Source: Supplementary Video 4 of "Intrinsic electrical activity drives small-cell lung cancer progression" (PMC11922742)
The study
The authors use patch clamp, calcium imaging and metabolic and tumour assays on mouse and human small-cell lung cancer cells, comparing neuroendocrine (NE) with non-neuroendocrine cells, and ask whether they are electrically active and what that activity does.

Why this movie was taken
It belongs to the tests of acetylcholine as a possible signal to NE cells. The cells are the mouse NE line AD984LN_fl, engineered to express the calcium sensor GCaMP6m (shown in grey, brighter when calcium rises). Carbachol, a drug that mimics acetylcholine, is applied to the culture; the matching figure uses superfusion at 40 µM, but the caption gives no dose and the moment of application is not marked. Single panel, fluorescence. The printed clock runs from 00:00 to 02:20, probably minutes and seconds. No scale bar is visible in the frames supplied.

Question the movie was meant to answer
Does the calcium signal in these cells change when carbachol is applied, and if so when, in which cells and for how long?

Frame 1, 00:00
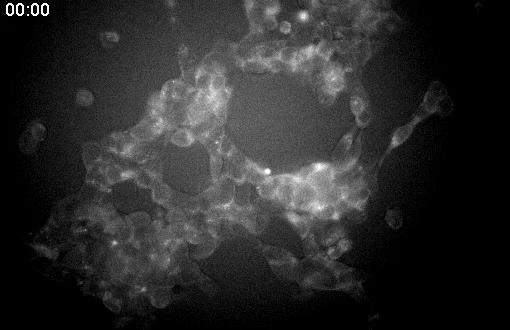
These mouse neuroendocrine small-cell lung cancer cells stick to one another in clumps and cords, leaving cell-free gaps between them, with a few single cells and one thin chain of cells outside the main network. NE tumour cells of this kind can be electrically excitable: depolarisation opens voltage-gated calcium channels, and calcium entering the cytosol binds GCaMP6m and brightens it. Carbachol could raise calcium by two routes. Nicotinic receptors are cation channels that depolarise the membrane directly, whereas Gq-coupled muscarinic receptors act through IP3 to release calcium from the endoplasmic reticulum. The sensor reports both routes alike, so this movie tests whether the cells respond, not which receptor they use.

At the start, most cells appear to be at low calcium, probably rest. Their GCaMP6m signal is modest, and many show a faint rim of cytoplasm around a darker centre, consistent with a sensor largely kept out of the nucleus. The clumps bordering the large gap are brighter, but stacked cells, unequal sensor expression or higher calcium could each explain that, and one frame cannot separate them. The small, intensely bright round body at the gap's edge is probably a dying cell or fragment. Whether any cell is spontaneously active can only be judged from changes over time.

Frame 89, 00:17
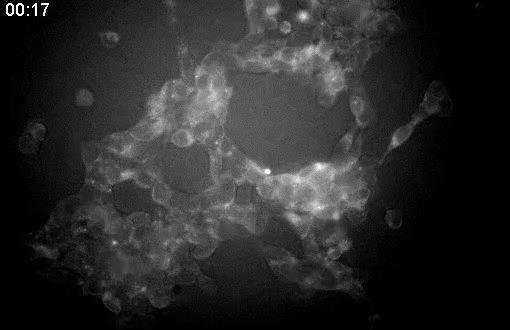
The NE cells stay at a steady calcium level through these 17 seconds. No cell or clump shows a GCaMP6m rise that stands out from the small frame-to-frame variation, and no wave passes along the cords. Either carbachol has not yet reached the cells or it has not yet raised their calcium. Because the moment of application is unmarked, the movie cannot separate these, but this stretch serves as a working baseline.

The clumps bordering the large gap hold nearly constant brightness, which argues against repeated large calcium transients there. Cell stacking or higher sensor expression now seems more likely, though a sustained calcium elevation would look the same. The quiet does not show that the cells are electrically silent: isolated action potentials may admit too little calcium to detect, and brief events could fall between the moments compared. The intensely bright round body also stays constant, as expected of a dying cell or fragment rather than a signalling cell.

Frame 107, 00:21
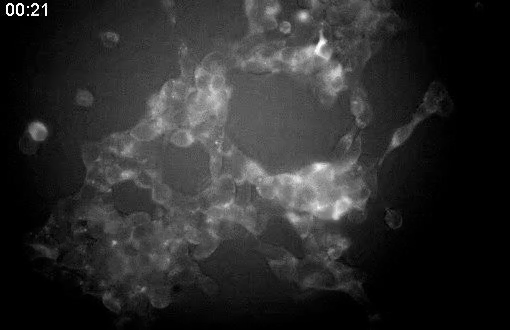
A few NE cells now raise their calcium sharply, the first clear responses after the quiet baseline. By 00:20 GCaMP6m brightens modestly in the cord at the lower edge of the large gap, and a cell with a short process on the cord across the gap starts to climb. By 00:21 signal flares in that cell, in one cell of the isolated pair and at the far end of the bright lower clump. Most other cells, including the pair's other member, remain near baseline.

Near-simultaneous onset in cells far apart, one outside the network, fits a shared dissolved stimulus better than a wave passed between touching cells. The bath was disturbed about 1 to 1.5 seconds earlier: at about 19.5 seconds the bright round body leaves, debris beside the lower clump shifts and the cell-free background steps up slightly everywhere, all as expected if solution was applied then. The stimulus is therefore probably carbachol, through either receptor route. Chance spontaneous firing is not excluded, and nor is the flow itself, since normal lung NE cells widely express the stretch-gated channel Piezo2 [PMC9721618], although whether this line does is unknown. The uneven start could reflect differences in drug arrival, receptor number or excitability.

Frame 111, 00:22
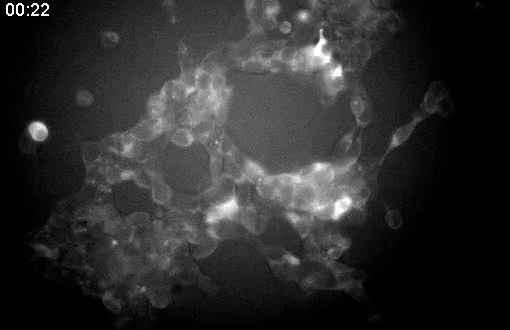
More NE cells now join the calcium response, and those that started continue to rise. A cell or small group in the bridge beside the bright lower clump climbs from near baseline to intense GCaMP6m signal within about a second. A second bright focus develops farther along the cord from the cell with the process, whose immediate neighbour also brightens. A smaller flare appears in the separate lower strand. The responding cell of the isolated pair brightens further while its partner stays dim, so sharing the same bath is not enough to respond in step.

Recruitment at scattered sites, with quiet cells between them, strengthens the case for a dissolved stimulus, probably carbachol, acting on cells of unequal sensitivity. Local coupling could add to it where neighbours brighten together. Rises this fast fit calcium entry during depolarisation, but IP3-driven release can be equally quick. A slight focus change alters some outlines, but is unlikely to explain such large, cell-restricted increases. None of the early responders has yet clearly recovered.

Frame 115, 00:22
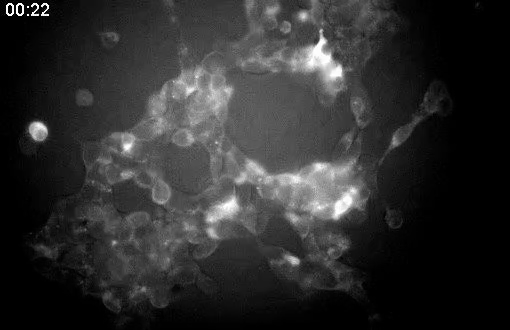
The calcium response continues to recruit NE cells within a fraction of a second, now often beside cells already responding. At the far end of the bright lower clump, the GCaMP6m signal extends from the intense cell to its neighbour. Dimmer signal also appears just below the bridge focus and at the narrow neck leading into the clump. On the opposite side of the network, a cell near the small round gap brightens clearly, while another on its border rises more weakly. Two cells in the left clump respond too, one on its outer part already bright and one facing the large gap just starting, while the clump's centre stays flat.

This pattern fits two processes acting together: carbachol, probably, reaching cells of differing sensitivity, and possibly local spread by gap junctions or released transmitter. Neighbours with similar sensitivity or drug exposure would look the same, and light scattered from intense cells could add to the nearby glow. The remote rises still favour a shared stimulus. The early responders, including the isolated-pair cell, stay bright, so calcium entry or release still matches or outpaces clearance, though GCaMP6m's slow decay would hide a very brief recovery. Much of the large lower-left cell mass remains near baseline.

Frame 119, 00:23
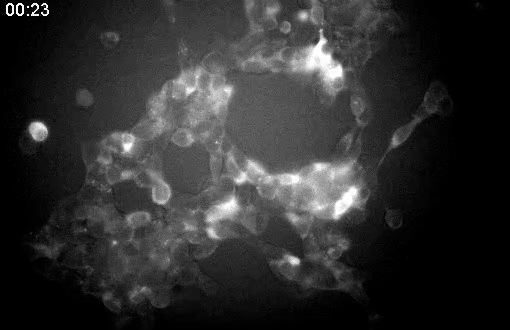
The calcium response is still widening, and the large lower-left mass now begins to take part. A cell on its upper border gains GCaMP6m signal, with a weaker gain in a cluster at its lower edge, while most of its interior stays near baseline. The rounded cell beside the small gap, only weakly active before, now brightens clearly. Cells at the neck of the bright lower clump also rise, along with others on the clump's gap-facing edge.

The newcomers are scattered, and no single front crosses the mass, so carbachol reaching cells of unequal sensitivity remains the likeliest explanation. The neck cells adjoin active ones, so local coupling could contribute there. The mass's quiet interior may receive drug later or have fewer receptors, and thick layers could also blur small responses.

Early responders, including the isolated-pair cell, remain bright, so their calcium stays raised beyond the first second or two. Its partner is still dim.

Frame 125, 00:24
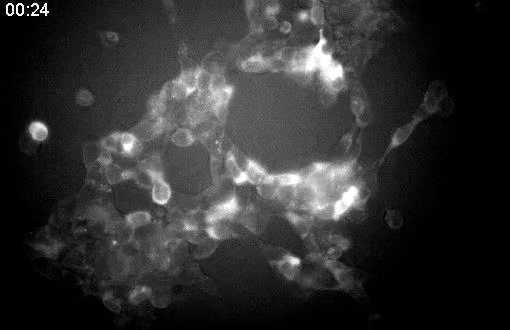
The calcium response is now deepening in cells that had started weakly, and a few new cells join. On the cord at the upper edge of the large gap, a cell at the end away from the intense cell with the process gains GCaMP6m signal over this second. The cells between them brighten less, so scattered light alone is a poor explanation. In the separate lower strand, the signal spreads through the cell beside the first flare, and another cell farther along rises on its own. The rounded cell beside the small gap and the cells at the clump's neck also climb further.

These slower rises probably reflect weaker or later receptor drive, with carbachol still accumulating around the cells. Early responders remain bright, with no clear recovery about three seconds after onset. The isolated pair's partner, several single cells and the thin chain stay near baseline, so responsiveness remains selective. In the large lower-left mass the border cells keep rising while the centre stays flat, so selectivity holds among touching cells as well.

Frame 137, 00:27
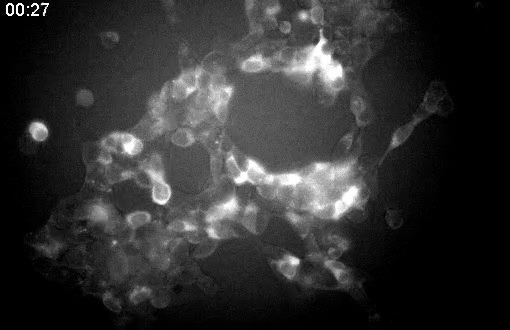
The calcium response moves into a slower phase, with NE cells climbing steadily over two to three seconds rather than flaring within one. In the large lower-left mass, a cell in the previously quiet upper interior gains GCaMP6m signal progressively. Its soft outline suggests it lies out of the focal plane. A cell flanking the bridge focus also emerges, the far-end cell of the upper cord keeps brightening, and the second responder in the lower strand intensifies. Beside the small gap, the cell cluster with the early bright focus fills in.

These late, graded rises fit drug, probably carbachol, still accumulating around less accessible or less sensitive cells. Slow IP3-driven release or summed calcium entry from repeated firing could look the same.

Early responders show no clear recovery about six seconds after onset, so their calcium probably remains raised, although the brightest may saturate the image and hide partial changes. The isolated pair's partner and the thin chain still do not respond, so selectivity persists.

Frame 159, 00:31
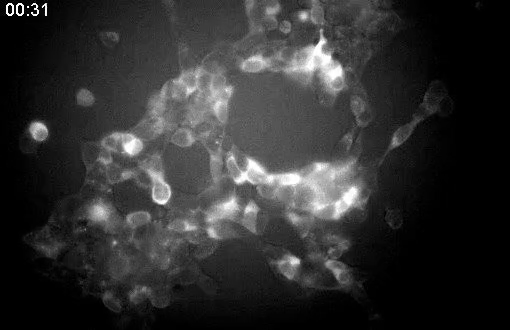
The calcium response is passing from recruitment toward a plateau, with the earliest responders starting to decline while a few late cells are still joining. The upper-interior cell of the large lower-left mass goes on rising to a peak near 00:29 to 00:30, then levels off. The cell flanking the bridge focus brightens further. A rounded single cell near the isolated pair gains almost half its resting GCaMP6m signal, and the spindle-shaped cell between the two gaps begins to rise at about 00:29. Such slow, late starts, eight or nine seconds after the first flares, suggest weak drive that takes time to build, or transmitter released by cells already active.

The far-end cell of the upper cord has passed its peak, and the responding cell of the isolated pair, the intense group on the upper cord and the bridge focus are slightly dimmer by 00:31. Receptor desensitisation, store depletion or calcium pumping overtaking supply could each begin such a fall. The bright lower clump remains strongly lit about ten seconds after onset, indicating a sustained response, not a brief spike. The pair's partner and the thin chain still show no clear rise.

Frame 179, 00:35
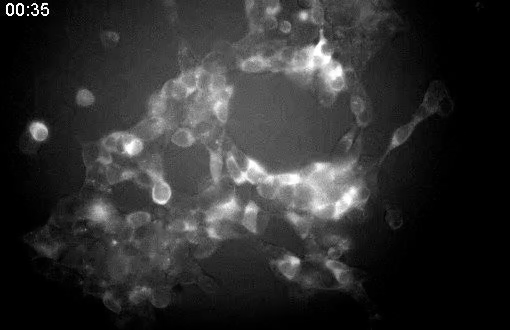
The calcium response is easing slowly in many early responders, while the last recruits reach their peak. The far-end cell of the upper cord loses more than half of its rise, and its intense neighbours dim enough for dark nuclei to show. The bright focus beside the small gap, both responders in the lower strand and the bridge focus also fade, whereas the isolated-pair cell holds steady. Decline at many separate sites together makes the earlier hint of recovery convincing.

Slow, incomplete decay suggests that pumps and exchangers are beginning to outpace a calcium supply that continues, probably because carbachol, which resists cholinesterase, is still present while receptors desensitise or stores run down. Light-driven bleaching adds a little, since cells that never responded also dim steadily.

The spindle-shaped cell between the two gaps climbs to about a third above its resting signal by 00:35, and the rounded single cell near the isolated pair peaks at about half above rest soon after. The pair's partner starts a faint rise. These cells share the bath with the early responders yet answer 10 to 15 seconds later, so their sensitivity or their route of activation probably differs.

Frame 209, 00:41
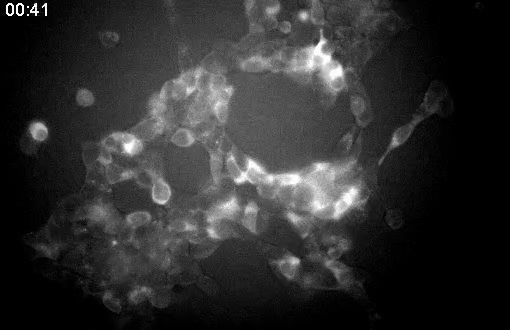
The calcium response continues its decline in most cells, but a few weak responses are only now developing. The upper-interior cell of the large lower-left mass loses more than half of its remaining GCaMP6m rise over these six seconds. The rounded cell beside the small gap, the far-end cell of the upper cord and the second responder in the lower strand fade more gently, as does the isolated-pair cell. The far end of the bright lower clump changes little about 20 seconds after onset, and a cell deeper in that clump edges upward.

Weaker responders probably recover sooner because their calcium supply is smaller, so pumps and exchangers overtake it earlier; saturation could hide some fall in the brightest cells. The spindle-shaped cell now falls back, completing a transient of roughly ten seconds.

The isolated pair's dim partner is now clearly brightening, some 20 seconds after its neighbour, while that neighbour is dimming, so spilled light is a poor explanation. The process of the thin chain also brightens and its cell body rises slightly. Late activation by built-up carbachol, by transmitter from active cells or by spontaneous firing could each explain these isolated rises.

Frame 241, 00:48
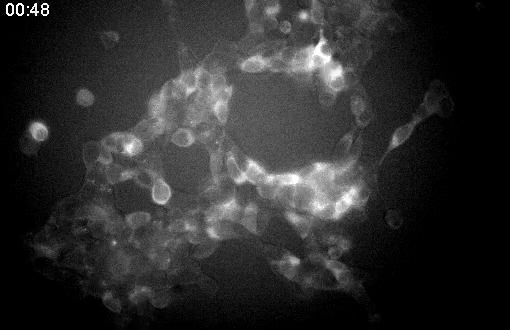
The calcium response keeps easing overall, while single cells rise on their own against the trend. Over these seven seconds GCaMP6m signal falls in the bridge focus and its flanking cell, at the neck of the bright lower clump, in the early focus beside the small gap and in the first lower-strand responder. The process-bearing cell of the upper cord and the far end of the lower clump stay strongly lit about 27 seconds after onset.

Calcium removal is probably outpacing a shrinking supply in most responders, while the strongest still receive sustained entry or release. Bleaching contributes, because cells that never responded have lost about a tenth of their signal since the start.

The far-end cell of the upper cord rises again, regaining about a third of its first response by 00:47. Quiet cells nearby keep their sharpness, so this is a second calcium rise, not refocusing. The isolated pair's partner peaks at about 00:44, nearly double its resting signal but far dimmer than its neighbour, and then eases; it can therefore respond, late and weakly. Continued carbachol driving repeated store release or firing would produce such uncoordinated rises, as would spontaneous activity. The two cells' different timing shows no common pacemaker.

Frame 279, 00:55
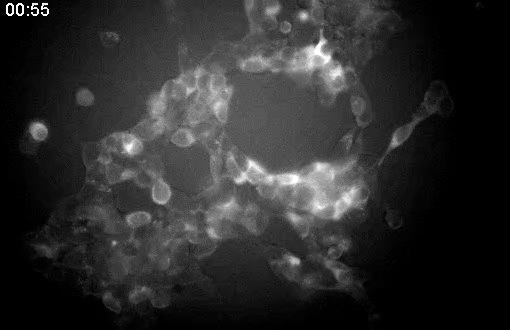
The calcium response keeps winding down, and the decline now reaches some of the most strongly driven NE cells. GCaMP6m signal eases in the intense cells at the far end of the bright lower clump and at the turn of the upper cord, so individual outlines reappear where glare had merged them. The rounded cell beside the small gap also fades. All remain bright about 34 seconds after onset, probably because carbachol still sustains some calcium entry or release while pumps and exchangers gradually gain on it. Bleaching accounts for a small part of the fall.

The far-end cell of the upper cord dims again, ending a second transient of roughly 15 seconds, shorter and smaller than its first. The isolated pair's partner also falls back toward rest, and the rounded single cell nearby begins to recover. A cell on the upper border of the large lower-left mass, which had responded early, brightens again by about a tenth while its surroundings do not. Such small rises superimposed on a decline fit intermittent firing or repeated store release under falling drive. Other cells do not follow, so each seems to be acting alone.

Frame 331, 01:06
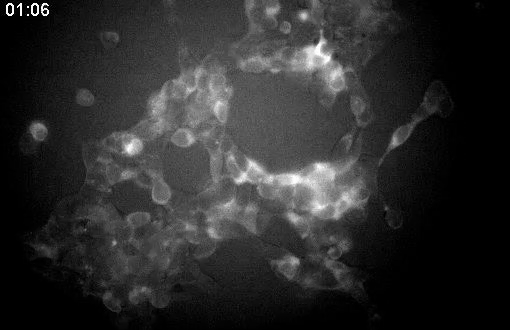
The calcium response continues its slow, uneven decline, with raised calcium persisting in the strongest responders about 45 seconds after onset. GCaMP6m signal falls in the isolated-pair cell, the rounded cell beside the small gap, the far-end cell of the upper cord and the far end of the bright lower clump. The process-bearing cell of the upper cord, the clump's gap-facing cells, the early focus beside the small gap and the first lower-strand responder hold up better.

Such gradual loss fits calcium clearance slowly overtaking a waning supply, probably through receptor desensitisation or store depletion while some carbachol remains. Bleaching adds to it, but the unequal loss suggests that cells also differ in drive or clearance.

The isolated pair's partner and the rounded single cell nearby have returned close to their resting signal, so weak responses can resolve fully. The spindle-shaped cell in the thin chain peaks at about 01:02, a fifth above rest, after a rise drawn out over more than 20 seconds. A cell on the left clump's border with the large gap holds its signal while the clump's unresponsive centre fades, so it probably keeps a raised calcium level. No synchronous second response appears.

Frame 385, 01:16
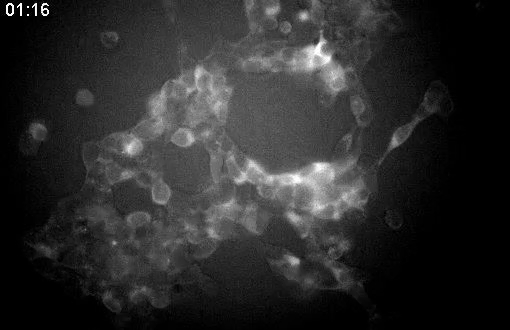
The calcium response continues its slow, partial recovery, and about 55 seconds after onset the strongest responders still have not returned to baseline. GCaMP6m signal eases in the isolated-pair cell, the early focus beside the small gap, the first lower-strand responder and parts of the bright lower clump, whose gap-facing cells and the process-bearing cell of the upper cord remain the brightest. Some supply of calcium therefore probably persists, with carbachol still present, while pumps and exchangers gain only slowly. High sensor expression and stacking, present before the response, also contribute to the clump's brightness.

Separate local rises now appear. A cell high in the left clump, which had returned to rest after a small early response, brightens sharply from about 01:14, while its neighbours and the clump's centre do not. At the far end of the lower clump, an early responder rises briefly around 01:12 and falls again. Renewed firing with calcium entry or release from refilled stores would look like this, and spontaneous activity cannot be excluded. The cell on the left clump's border with the large gap fades, and the thin-chain cell settles slowly. These events share no common timing, so no second shared response is under way.

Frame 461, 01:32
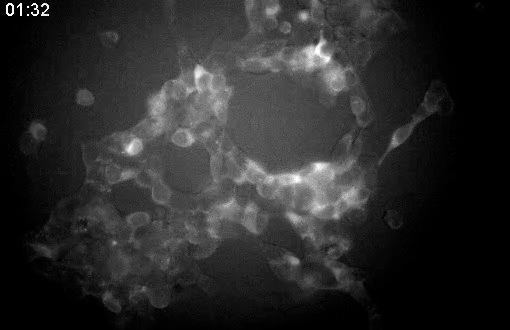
The shared calcium response keeps subsiding, while several NE cells run through fresh rises of their own about a minute after onset. The cell high in the left clump climbs within a few seconds to nearly half above its resting GCaMP6m signal, peaks at about 01:22 and stays raised. At the far end of the lower clump, a cell dims to near rest by 01:20 and is bright again by 01:29. The cell flanking the bridge focus gains about a tenth and holds it. Their timings differ and their neighbours do not join, so these are local events.

Elsewhere recovery advances. The isolated-pair cell and the rounded cell bordering the small gap fade further, and a thin cytoplasmic rim again surrounds a darker nucleus, nearer the resting look. The process-bearing cell of the upper cord still keeps about two-thirds of its rise. The lower clump was bright before the response, so its remaining signal cannot all be read as raised calcium.

Slow clearance against a weak, continuing supply still fits the decline, with remaining carbachol a likely driver. In other cells, muscarinic agonists can evoke oscillating calcium release [PMC9007940], so repeated rises are compatible with drug action, but spontaneous activity would look the same.

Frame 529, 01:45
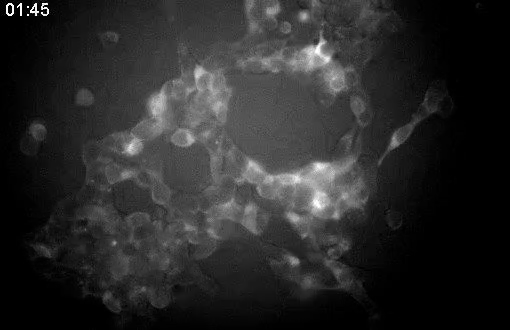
One NE cell inside the bright lower clump now raises its calcium afresh, while most of the network continues its slow recovery. This cell, set back from the large gap, begins to brighten by about 01:38, is clearly brighter by 01:40, and stays intense from 01:43 to 01:45. The rise takes several seconds and its immediate neighbours do not follow, so this looks like a local event, not a second wave of drug response or spread through coupling.

The cell may have resumed firing and admitted calcium, or released it again from refilled stores, with carbachol probably still present. Spontaneous activity or a cell losing calcium control is also possible.

Other cells follow their own courses. A cell on the outer side of the left clump brightens gradually, gaining about a tenth, while the cell high in the same clump fades from its transient. The far end of the lower clump completes its renewed rise and returns toward rest as the set-back cell stays bright. The early focus beside the small gap eases further. The isolated-pair cell flickers slightly at a level not far above its own rest, and its partner stays at rest.

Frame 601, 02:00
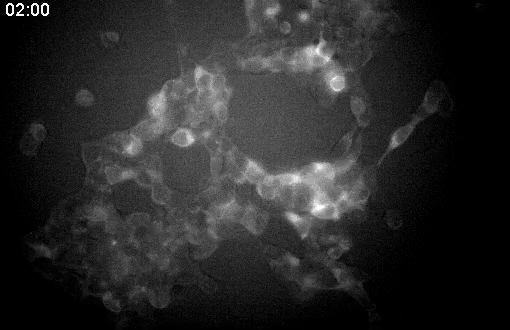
Individual NE cells are now reactivating at separate times, while the shared calcium response fades toward its end. On the upper cord, a rounded cell just beyond the one with the process starts to brighten by 01:55. It reaches intense GCaMP6m signal by 01:57 and is still bright at 02:00, as a rim around a darker nucleus. Its neighbours do not follow and the process-bearing cell dims, so this is a rise in that one cell.

In the lower clump, the reactivated cell eases somewhat, then a crescent along its outer side brightens between 01:57 and 02:00. This may be an adjoining cell, leaving local spread possible there. A cell on the border of the small gap facing the left clump also brightens from about 01:54, by a little over a tenth, and a cell near the bridge gives a brief pulse around 01:47.

Such scattered rises fit renewed firing with calcium entry, or release from refilled stores, perhaps with carbachol still present; spontaneous activity would look the same. Elsewhere recovery advances: the isolated-pair responder is close to its own starting level, still a little brighter than its partner as it was at rest, and the early focus beside the small gap stays well below its peak.

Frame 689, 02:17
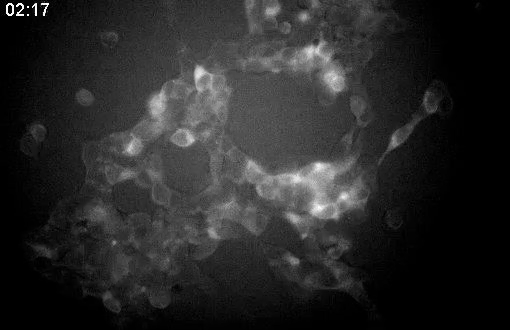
Local calcium rises in the reactivated NE cells are now subsiding, while others begin and no network-wide response replaces them. The rounded upper-cord cell fades over several seconds from an intense GCaMP6m rim to a softer, still raised signal, as a weaker glow grows beside it, probably in a neighbour. The crescent in the lower clump stays intense to about 02:08, then eases by 02:17. These transients, lasting roughly 10 to 20 seconds, fit a burst of calcium entry or store release followed by pumping.

The cell high in the left clump brightens again from about 02:03, its second late rise, and holds. In the thin chain, one of the far cells, silent until now, climbs by about a third from 02:04 while the cell touching it stays dark. Its onset more than 100 seconds after the first flares suggests spontaneous or renewed firing, not drug arrival. A cell beside the bridge focus starts a small rise at about 02:14.

The isolated-pair responder stays near its own resting level. The clump stays bright nearly two minutes after onset, partly because it began bright. Unresponsive cells have lost about a quarter of their signal to bleaching, so a clump back at its starting brightness may still hold raised calcium.

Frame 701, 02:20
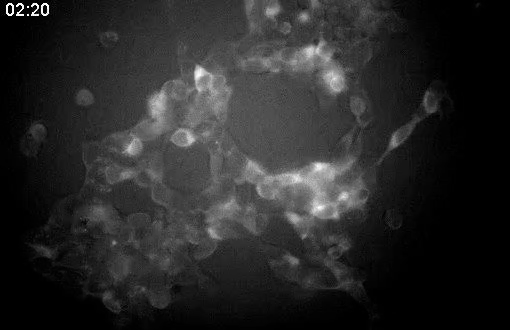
Most NE cells' calcium levels barely change over these last three seconds, but three local rises are still in progress. The cell high in the left clump brightens further, to nearly half above its original resting GCaMP6m signal. One far cell of the thin chain keeps climbing, and the cell beside the bridge focus holds its recent gain. The rounded upper-cord cell stays moderately raised, the reactivated cells of the lower clump go on easing, and the isolated-pair responder remains near its own rest.

Across the movie, calcium therefore rises abruptly from about 00:20 in a scattered subset of cells, a second or so after signs of a bath disturbance and probably as carbachol arrives. It falls slowly over tens of seconds, with late single-cell responses and asynchronous reactivations from about 00:41 to the end. Selective recruitment and unequal delays suggest unequal receptors or excitability. Without a marked application time, a vehicle control or receptor blockers, the movie alone cannot prove that carbachol caused the rise, exclude a response to flow, or separate nicotinic entry from muscarinic store release.

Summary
These mouse neuroendocrine (NE) cells hold calcium steady for about 19 seconds. At about 19.5 seconds a loose body leaves, debris shifts and the background steps up, probably because solution was applied. From 00:20–00:21 calcium rose sharply in a few separated cells, including one of an isolated pair, and by 00:23 many scattered cells had joined. Onset followed no front: half-rise times in 31 regions show no clear dependence on position, whereas in this paper's electrical-stimulation movie they grow with distance from one site. This fits a dissolved stimulus, probably carbachol, acting on cells of unequal sensitivity. Both routes are plausible: nicotinic subunits α3, α5 and β4 support small-cell lung cancer viability [PMC3774984], and one such line expresses muscarinic M3 receptors [PMC5999821].

Most strong responders peaked by 00:31 and lost half their rise over the next 10 to 45 seconds, as expected if pumps and exchangers overtook a waning supply. Weaker cells joined up to 20 seconds late. From about 00:41 single cells rose again or for the first time, each on its own schedule, to the end. Bleaching (about a quarter of the signal in unresponsive cells) and saturation limit comparison of amplitudes; quiet cells show no focus drift that would explain these rises.

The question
The movie answers largely yes for timing, partly for cause. Calcium clearly changes: 00:00 to 00:17 is quiet, the first flares come at 00:21, and 00:23 shows widespread activation. Roughly a quarter of the imaged cell area responds early, on the upper cord, bridge, left and lower clumps, lower strand, small-gap borders and parts of the lower-left mass; the interiors of the left clump and lower-left mass do not. Most responders fade over tens of seconds to more than a minute (00:41, 01:16), though the process-bearing cell keeps half its rise until about 01:53. The isolated-pair responder is back near its own rest by 02:00. Attribution to carbachol is probable, not proven: application is unmarked, no vehicle control is shown, flow could itself be a stimulus, and the same line shows spontaneous waves in Supplementary Video 1. If the bath disturbance marks application, delay to the first flares is about 1 to 1.5 seconds. The movie cannot give receptor type or an exact fraction of cells.

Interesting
First, the isolated pair's members share the bath, yet one flares at 00:21 and the other rises only from about 00:32, nearly doubling its dim signal at 00:44 and resting again by about 01:06. They may differ in acetylcholine receptors, excitability or sensor level, or the second may answer transmitter from the first. I am confident of the delay, not its cause. Receptor staining or patch clamp of the same cells, and imaging after transmitter-receptor block, would help.

Second, single cells keep rising after the shared response: the end of the upper cord at 00:47, a high left-clump cell from 01:14 and again from 02:03, the far end of the lower clump near 01:12 and 01:29, a lower-clump cell from 01:38, an upper-cord cell from 01:55 and a thin-chain cell from 02:04. Repeated store release, renewed firing or spontaneous activity could each do this. I am confident of the rises, but unsure they depend on the drug. Longer baselines, washout, tetrodotoxin, channel blockers and store depletion would test this.

Third, recruitment often extends to neighbours of active cells between 00:22 and 00:24, and a crescent beside the reactivated clump cell brightens by 02:00. Neighbouring regions tend only weakly to start together, no more than chance could give. Local coupling or released transmitter is possible, but confidence is low because similar sensitivity or scattered light could explain it. Stimulating one cell, with and without gap-junction or transmitter-receptor blockers, would test it.

